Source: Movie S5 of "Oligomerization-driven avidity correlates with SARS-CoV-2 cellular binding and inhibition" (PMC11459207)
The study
The authors use mass photometry, a label-free light-scattering method that images and weighs single protein complexes, to study how the trimeric SARS-CoV-2 spike protein interacts with its receptor ACE2 and with patient-derived antibodies, in solution and on lipid membranes.

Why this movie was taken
It shows spike in the presence of an antibody; a companion movie shows the same spike without it. There are no cells. Wuhan-type spike stabilised by six prolines (HexaPro) is tethered by its His-tag to a supported lipid bilayer containing 1% NTA(Ni) lipid, on which it can diffuse. COVOX384, a full-length IgG that binds the receptor-binding domain, was added at 5 nM and incubated for about 1 h before the clip. Each spot is a single particle; there is no dye, and the strength of its contrast reports its mass. The running median (600 frames) is subtracted to remove static background. Single grey panel, contrast scale -0.03 to +0.03, field 6.3 x 9.9 µm, scale bar 1 µm. 10 s recorded at an effective 270 Hz, played back at 30 Hz (slowed 9 times).

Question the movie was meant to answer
What are the contrast and the mobility of membrane-tethered spike particles in the presence of this antibody?

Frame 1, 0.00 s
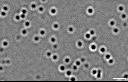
Spike, the SARS-CoV-2 fusion protein, is a trimer carrying three receptor-binding domains (RBDs), the parts that grip ACE2 on a host cell. Here HexaPro trimers, locked in the prefusion form, hang by their His-tags from nickel-bearing lipids in a fluid bilayer, so they can drift in two dimensions and meet one another, loosely as they would on a viral envelope. COVOX384 IgG has two RBD-binding arms, whose footprint overlaps that of ACE2 (PMC7891125). Both could bind one trimer, or each could hold a different trimer and link them into a heavier complex. Such a complex should scatter more light and, with more lipid anchors, probably diffuse more slowly. The clip tests both predictions.

After about an hour with antibody, the membrane holds a mixed population of roughly 45 to 50 particles. Most scatter strongly, several with especially deep contrast and pronounced surrounding rings, while about a quarter are much fainter. In the companion movie of the same spike without antibody, shown on the same contrast scale, nearly all particles are faint (about 1.4% contrast) and strong ones are almost absent. The strong class here is therefore probably made by the antibody: at about three times the bare-spike contrast it is too heavy for one trimer with three IgGs, so it probably holds two or more trimers. Several particles touch or overlap; one frame cannot separate linkage from chance proximity. Because the running median removes stationary material, the visible particles are probably mobile over a second or so.

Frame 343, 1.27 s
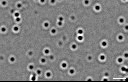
Membrane-tethered spike complexes are diffusing within the fluid bilayer and meeting often, but the encounters that can be followed do not last. Two strongly scattering particles overlap so closely at about 0.6 s that they form one elongated spot. They are side by side by 0.84 s and roughly 1 µm apart by 1.06 s, so this was probably a chance pass. A loose group of four likewise loosens.

An IgG spans only about 15 nm, far below optical resolution, so trimers it bridges should appear as one heavier spot. The earlier suggestion that touching spots might be linked is therefore unlikely to hold for resolved pairs; if linkage exists, it is hidden inside single deep spots.

One such isolated particle wanders only about 0.4–0.6 µm per 0.2 s, consistent with a complex still carried by mobile lipids. The faint minority persists, so the mass spread holds. Crowding prevents reliable matching of most others, leaving the mobility difference untested.

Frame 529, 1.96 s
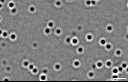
Antibody-treated spike probably includes lasting heavy complexes as well as momentary overlaps. Two strongly scattering particles near the middle of the membrane merge at 1.38 s, separate, form one very deep, round spot at 1.61 s, then are two again by 1.73 s. Staying close for about half a second could reflect weak association, but two diffusing complexes can also re-meet by chance. This qualifies the earlier note: a deep single spot is evidence of linkage only if it persists.

One particle near the bottom edge does persist, keeping its deep contrast from 1.38 to 1.96 s and staying within about 0.4 µm. The heavier member of the central pair also takes short steps, while a somewhat lighter isolated particle often jumps about 0.5 µm in the same 0.12 s. This gives the first, anecdotal support for heavier complexes moving more slowly, probably because more lipid anchors add drag. Faint particles remain, so not all material has been incorporated into heavy complexes.

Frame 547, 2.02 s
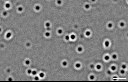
Spike complexes are still colliding as they diffuse, and two pairs have just closed to below the optical resolution. One lies near the left edge and one in the right half; each goes from two resolved particles at 1.96 s to a single elongated spot by about 2.01 s. Their persisting elongation shows that the two centres remain farther apart than an IgG bridge of about 15 nm would hold them, so these look like encounters, not crosslinking, at least so far.

A faint particle skirts the heavy member of the central pair and ends near the next particle without being visibly captured. It covers about 0.6 µm while the heavy one shifts about 0.35 µm, and another faint particle moves about 0.5 µm. This fits lighter material carrying fewer anchors, though another faint particle barely shifts overall, so contrast does not predict every step. The deep particle near the bottom edge now looks somewhat weaker beside new neighbours, perhaps because their signals overlap, making it a less secure example of a lasting heavy complex.

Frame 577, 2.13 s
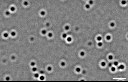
Spike complexes are colliding and parting again within tens of milliseconds, as expected for particles diffusing independently. Both pairs that had closed by 2.02 s are resolved by 2.06 s and then drift about 0.6 and 0.8 µm apart, confirming them as encounters. In the left-centre, two strong particles and a faint one pile up from about 2.04 s; the faint one re-emerges at 2.10 s and the strong two by 2.11 s, so no lasting capture occurred. Near the top left, two complexes fuse into a deep, nearly round spot that splits within about 20–40 ms, showing how convincingly overlap can mimic a heavy assembly.

The central heavy particle behaves differently: it stays deep even when no neighbour overlaps it and shifts only about 0.3 µm overall. That fits a stable multi-spike complex, probably antibody-linked, though preformed aggregation remains possible. The bottom-edge particle is deep again, so its earlier weakening was probably overlap. Among faint particles, one moves about 0.8 µm while another barely shifts, so mobility still tracks mass only loosely.

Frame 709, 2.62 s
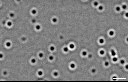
Spike complexes keep diffusing and colliding, and the best-followed particles now suggest, from three tracks only, that mobility falls as mass rises. The central heavy particle stays deep when isolated around 2.46–2.54 s, strengthening the case for a stable assembly. Its typical step per 0.08 s is about 0.25 µm, against roughly 0.35 µm for an isolated strong particle and 0.45 µm for a faint one, probably because additional anchored spikes add membrane drag. Yet all three end about 0.6–0.7 µm from where they began, so net displacement alone would miss this.

In the crowded right side, an elongated contact at 2.38 s becomes a very deep, ringed spot at 2.46 s, then breaks up by 2.54 s, so it was overlap rather than a lasting complex. A faint particle passes over a strong one and lingers about 0.5 µm away, too far for an IgG bridge. The bottom-edge heavy particle drifts out of the field, ending that test.

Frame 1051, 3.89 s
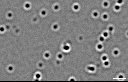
Spike on the bilayer is still mixing by diffusion, and the central heavy particle remains the best candidate for a stable multi-spike complex. It can plausibly be followed for the whole interval, staying deep with a strong ring even when it stands alone at 3.47 and 3.68 s. By 3.89 s it broadens and looks lopsided, more probably through overlap with neighbours than through real growth.

Its steps average roughly 0.4 µm per 0.21 s, against about 0.25 µm per 0.08 s earlier. That is the square-root growth with time expected for free Brownian motion at about 0.2 µm²/s, so the complex is slow but shows no clear sign of being trapped.

Other gatherings do not last. A deep spot in the right half at 3.04 s probably resolves into separate particles by 3.26 s, a lower-left elongated pair parts, and a row of strong particles scatters by 3.47 s. Faint particles persist, so 3.9 s of imaging shows no wholesale conversion into heavier complexes.

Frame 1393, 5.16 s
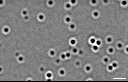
Two spike assemblies have just joined and stayed joined, the first lasting capture in the clip. In the crowded right half, a common strong particle meets a heavier one at about 4.15 s, and a single, deeper, ringed complex then replaces them. Six strong particles in the group become five while their summed contrast hardly changes, and the product carries about the sum of its parts (roughly 4% and 6% giving 10%). It keeps that contrast to 5.16 s, including when it stands alone at 4.46 s, whereas chance overlaps elsewhere reopen within tens of milliseconds to a fraction of a second. An IgG with a free arm reaching an open RBD is the probable bond, but sticking by another route would look the same.

The central complex's lopsided shape at 3.89 s was overlap: by 4.10 s lighter neighbours are resolved beside it and it stays deep, at about 8%. A third heavy complex moves along the bottom edge, in and out of view. The new product diffuses at about 0.18 µm²/s, somewhat slower than the central complex, as extra lipid anchors would predict. Lighter spikes pass within about 0.5 µm of the central complex without visible capture. Faint particles persist.

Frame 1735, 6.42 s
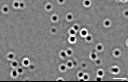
Spike assemblies can lose material as well as gain it: the central complex appears to drop about a quarter of its contrast near 5.4 s. A strong neighbour covers it at 5.39 s, and when the cluster opens at 5.41–5.44 s nothing of its former depth (about 8%) remains. The heaviest particles left are near 6%, and a faint one stands beside them. The loss is about one faint unit, so a trimer, perhaps with its IgG, probably came off. A different faint particle was drifting nearby just before, so the piece itself cannot be identified securely.

The right-half complex holds together. A neighbour overlaps it at 5.56–5.58 s, making it elongated, but is resolved beside it soon afterwards; by 5.79 s the complex is round and alone with a similarly strong ring, so it was not a capture.

The lower-left complex stays deep and ringed throughout, often standing alone. It diffuses at about 0.37 µm²/s, roughly twice as fast as the right-half complex, and ends about 2 µm away. Being heavy does not mean being immobilised; antibody linkage remains a probable but untested cause. Faint particles persist, so the mass spread remains.

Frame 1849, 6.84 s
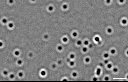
Two heavy spike complexes stay intact while brief pile-ups around them fall apart. The lower-left complex remains round, deep and ringed with no neighbour overlapping it. The right-half complex is grazed by several lighter spikes, then stands resolved at 6.70 s with similar contrast, so no lasting capture is visible. By contrast, deep spots near the centre, lower left and bottom elongate within about 0.07–0.14 s and probably resolve into lighter particles, as overlap predicts. By 6.84 s no spike in the central group keeps the deepest contrast, as expected if the earlier central complex lost a unit near 5.4 s and now resembles the other moderately heavy particles.

The two persistent complexes move differently. The right-half one averages about 0.25 µm per 0.07 s, but the lower-left one nearly 0.4 µm, ending about 1.6 µm away. The slow rate estimated earlier therefore does not describe every heavy particle here. Six steps allow for chance, but the lower-left complex may have fewer engaged lipid anchors than its mass suggests.

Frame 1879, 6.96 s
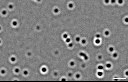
Two heavy spike complexes remain intact while ordinary collisions form and dissolve around them. Below the centre, two strong spikes merge into one round, ringed spot at 6.86 s and are separate again by 6.90 s, too brief for stable antibody linkage.

The right-half complex elongates at 6.88 s, and by 6.90 s a lighter spike stands beside it. That spike was probably already there, its contrast weakened at 6.84 s by the complex's bright ring. It stays 0.4–0.5 µm away while moving round to the other side, and the complex remains deep, so neither capture nor loss is evident. Nearby, probably three strong spikes gather into a curved chain by 6.96 s; its length fits overlap, but its fate is open.

Both heavy complexes now average about 0.12–0.14 µm per 0.02 s, roughly 0.2–0.3 µm²/s. So short a stretch does not overturn the earlier difference: over the seconds already followed, the lower-left complex diffuses about twice as fast as the right-half one. Its contrast is only slightly lower, about 8.5% against 10%, so fewer engaged lipid anchors remain a possible reason. Faint particles persist.

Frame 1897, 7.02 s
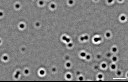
Lighter spikes pass over heavier ones and come out again, so contact alone rarely gives lasting linkage here. A neighbouring spike coincides with the right-half complex at 7.00 s, making it one broad, strongly ringed spot. By 7.01 s it protrudes from the far side and is still partly overlapping at 7.02 s. This looks like a crossing in progress rather than capture.

The curved chain left open earlier probably was overlap. One spike is resolved from an elongated pair at 6.98 s, and by 7.00 s the stronger contrast lies on the other side, as if the middle spike had drifted from one neighbour to the other. Free diffusion predicts such swapping; a stable antibody bridge does not. In the lower right, faint particles also emerge beside strong ones, probably after being hidden beneath their signal.

The lower-left complex stays round and deep, shifting about 0.25 µm, consistent with its earlier mobility. Two new close pairs near the centre are still unresolved.

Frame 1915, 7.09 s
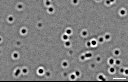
The right-half complex lets a passing spike go, supporting the earlier reading of a crossing rather than capture. The lighter spike is resolved on its far side by 7.03 s and clear of it by 7.06 s, leaving the complex round and as deep as before. The complex has moved only about 0.3 µm, in line with its earlier mobility.

Both close pairs near the centre were also encounters. One becomes a deep, ringed spot at 7.03–7.06 s, then opens to about 0.5 µm. The other merges briefly and splits, and one of its spikes probably drifts up to the heavy complex. At about 0.4 µm it is too far to be bridged by an IgG.

Just below, a strong spot is probably two spikes, since it ends as part of a row of three whose partners seem to have swapped. In the lower right, a faint particle emerges between strong ones at 7.07 s and is probably hidden again by 7.09 s. The lower-left complex remains intact.

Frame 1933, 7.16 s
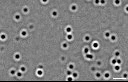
The right-half heavy complex has lost the neighbour that had drifted up to it. That spike is clear by 7.12–7.14 s and about 0.8 µm away by 7.16 s, leaving the complex alone and as deep as before, so the approach was another encounter, not capture.

The departing spike then joins the row of three below. All three collapse into one broad, strongly ringed spot at 7.12 s, and by 7.14 s the group probably reads as two overlapping pairs, another apparent change of partners that free diffusion predicts and a stable antibody bridge would resist.

Near the bottom edge, two strong spikes merge into a very deep spot at 7.11 s and stand about 0.7 µm apart by 7.14 s, again mimicking a heavy assembly for only tens of milliseconds.

A faint particle beside the lower-left complex disappears into its ring at 7.12 s and probably re-emerges on another side at 7.14 s. It stays about 0.45 µm away, so it has been neither visibly captured nor yet released. Both heavy complexes persist.

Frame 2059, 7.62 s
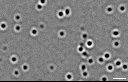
The lower-left heavy complex diffuses out of the field without capturing its faint neighbour. The faint particle is about 0.7 µm away by 7.31 s and well clear by 7.39 s, when the complex reaches the bottom edge. That settles the release left open earlier and ends this track, with the complex still deep when last seen whole.

The right-half complex meets another lighter spike, which sits about 0.5 µm away at 7.39 and 7.47 s, then is more than 1 µm off by 7.54 s, so again there was no lasting linkage. The complex's steps mostly stay at or below 0.2 µm per 0.08 s, except one of about 0.5 µm after 7.47 s. Its ring also looks weaker afterward. Interference from neighbours or a mistaken match is possible; loss of a subunit cannot be excluded, so its stability is now less secure.

Below it, the two overlapping pairs come apart by 7.23 s, as independent diffusion predicts. Faint particles persist.

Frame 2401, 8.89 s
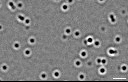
The right-half heavy complex remains the one assembly that can still be followed, and lighter spikes crowd around it without visible capture. It is deep and strongly ringed again at 7.83 and 8.26 s, so the weaker ring noted just before 7.62 s was probably interference from neighbours rather than loss of a subunit. Several spikes surround it at 8.47 s, and one overlaps it at 8.68 s, drawing it out. By 8.89 s it is round again, with a faint particle about 0.4 µm away and a stronger one at about 0.6 µm, both too far for an IgG bridge. Its steps average roughly 0.3 µm per 0.21 s and it ends only about 0.3 µm from its start. That is slightly slower than before, but within chance for six steps.

Below and to its right, changing rows of two to four lighter spikes form and break, as free diffusion predicts. At 8.89 s several elongated pairs, including a deep one near the right edge, are still unresolved. Faint particles persist.

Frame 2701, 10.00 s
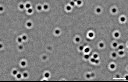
The right-half heavy complex outlasts every later encounter, which makes the union near 4.15 s a stable one: it has held for almost six seconds. It stays deep and ringed to 10.00 s, and a spike about 0.6 µm away at 9.44 s is gone by 9.63 s. Its steps average about 0.4 µm per 0.19 s, including one of about 0.8 µm at the end. Finer tracking gives roughly 0.2 µm²/s, as since it formed, so the slightly shorter steps before 8.89 s were chance, not slowing.

The elongated pairs left open at 8.89 s probably separate by 9.07–9.26 s. A new deep, lopsided spot below the complex is unresolved when the clip ends.

Earlier notes treated the common strong particles as simply "lighter spikes", but they scatter about three times as much as the antibody-free spike of the companion movie and so probably already hold about two linked trimers. Few lasting captures could then mean that binding had largely reached steady state, with only occasional gains and losses. Faint particles persist; at slightly more than bare-spike contrast they are probably single trimers, some with IgG. The trimer and IgG numbers still need a mass calibration.

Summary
HexaPro spike trimers, held by His-tags on nickel lipids, diffuse in a fluid bilayer. COVOX384 IgG has two RBD-binding arms, so it could bind one trimer or link two. From the first frame the membrane carries a mixture: many strongly scattering particles, a faint minority and a few very heavy, ringed ones.

The particles collide constantly, and most followed contacts part within tens to hundreds of milliseconds (pairs closing at 2.02 s and resolved by 2.06 s; a merger at 6.86 s split by 6.90 s). Two exceptions stand out. At about 4.15 s two assemblies in the right half unite, and the product keeps roughly their summed contrast to 10.00 s. The central heavy complex, traceable from the first frame, loses about a quarter of its contrast near 5.4 s, probably shedding one unit. A third heavy complex, lower-left, is followed from 4.9 s until it leaves at about 7.4 s. Numbers in each class stay roughly constant, so the population is near steady state, with most linkage made before recording and occasional exchange still going on.

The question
With antibody, most spike particles are much heavier and slower than without it. Isolated particles fall into classes near 1.9%, 4.3% and 5.9% contrast, with a few near 8% and 10% (values beyond the 3% display limit are inferred from the unsaturated flanks and rings). In the companion movie of the same spike without antibody, on the same scale, about nine in ten are near 1.4% and strong particles are almost absent. Diffusion falls from about 0.9 µm²/s for faint particles, like the bare spike's 0.85, to about 0.47 for the common strong class, 0.34 for the next and 0.2–0.4 for the heaviest. Nearly all visible particles are mobile, but median subtraction would hide immobile ones. The comparison supports antibody-linked spikes, since three IgGs could not triple the mass of one trimer; it is one movie per condition, and no mass calibration is given.

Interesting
1. The contrast classes form a ladder with steps of about 2%, and mobility falls roughly as one over the step number. The simplest guess is one, two, three or more trimers, each with an IgG or two, every trimer adding its own lipid drag; in dynamin on bilayers, too, diffusion falls inversely with subunit number (PMC8490153). I am fairly sure of the classes, less of their make-up. Test with calibrated masses and one-armed Fab, which should leave only the first step.

2. Lasting capture is rare but real: one union persists for almost six seconds among very many collisions that do not. RBDs may mostly be occupied, or tethered trimers may seldom meet in a bridging orientation. I am confident that the union lasts, but an antibody bond is a guess. Test by recording from antibody addition across a concentration series, then adding fresh spike.

3. Heavy complexes of similar contrast differ in mobility: the lower-left one (about 8.5%) diffuses at about 0.37 µm²/s, the central one (8%) at 0.25 and the right-half one (10%) at 0.2. Some may hang from fewer engaged His-tags, with trimers held up only by antibody. Confidence is moderate for the difference, low for the cause. Test by varying nickel-lipid content and tracking many heavy complexes.

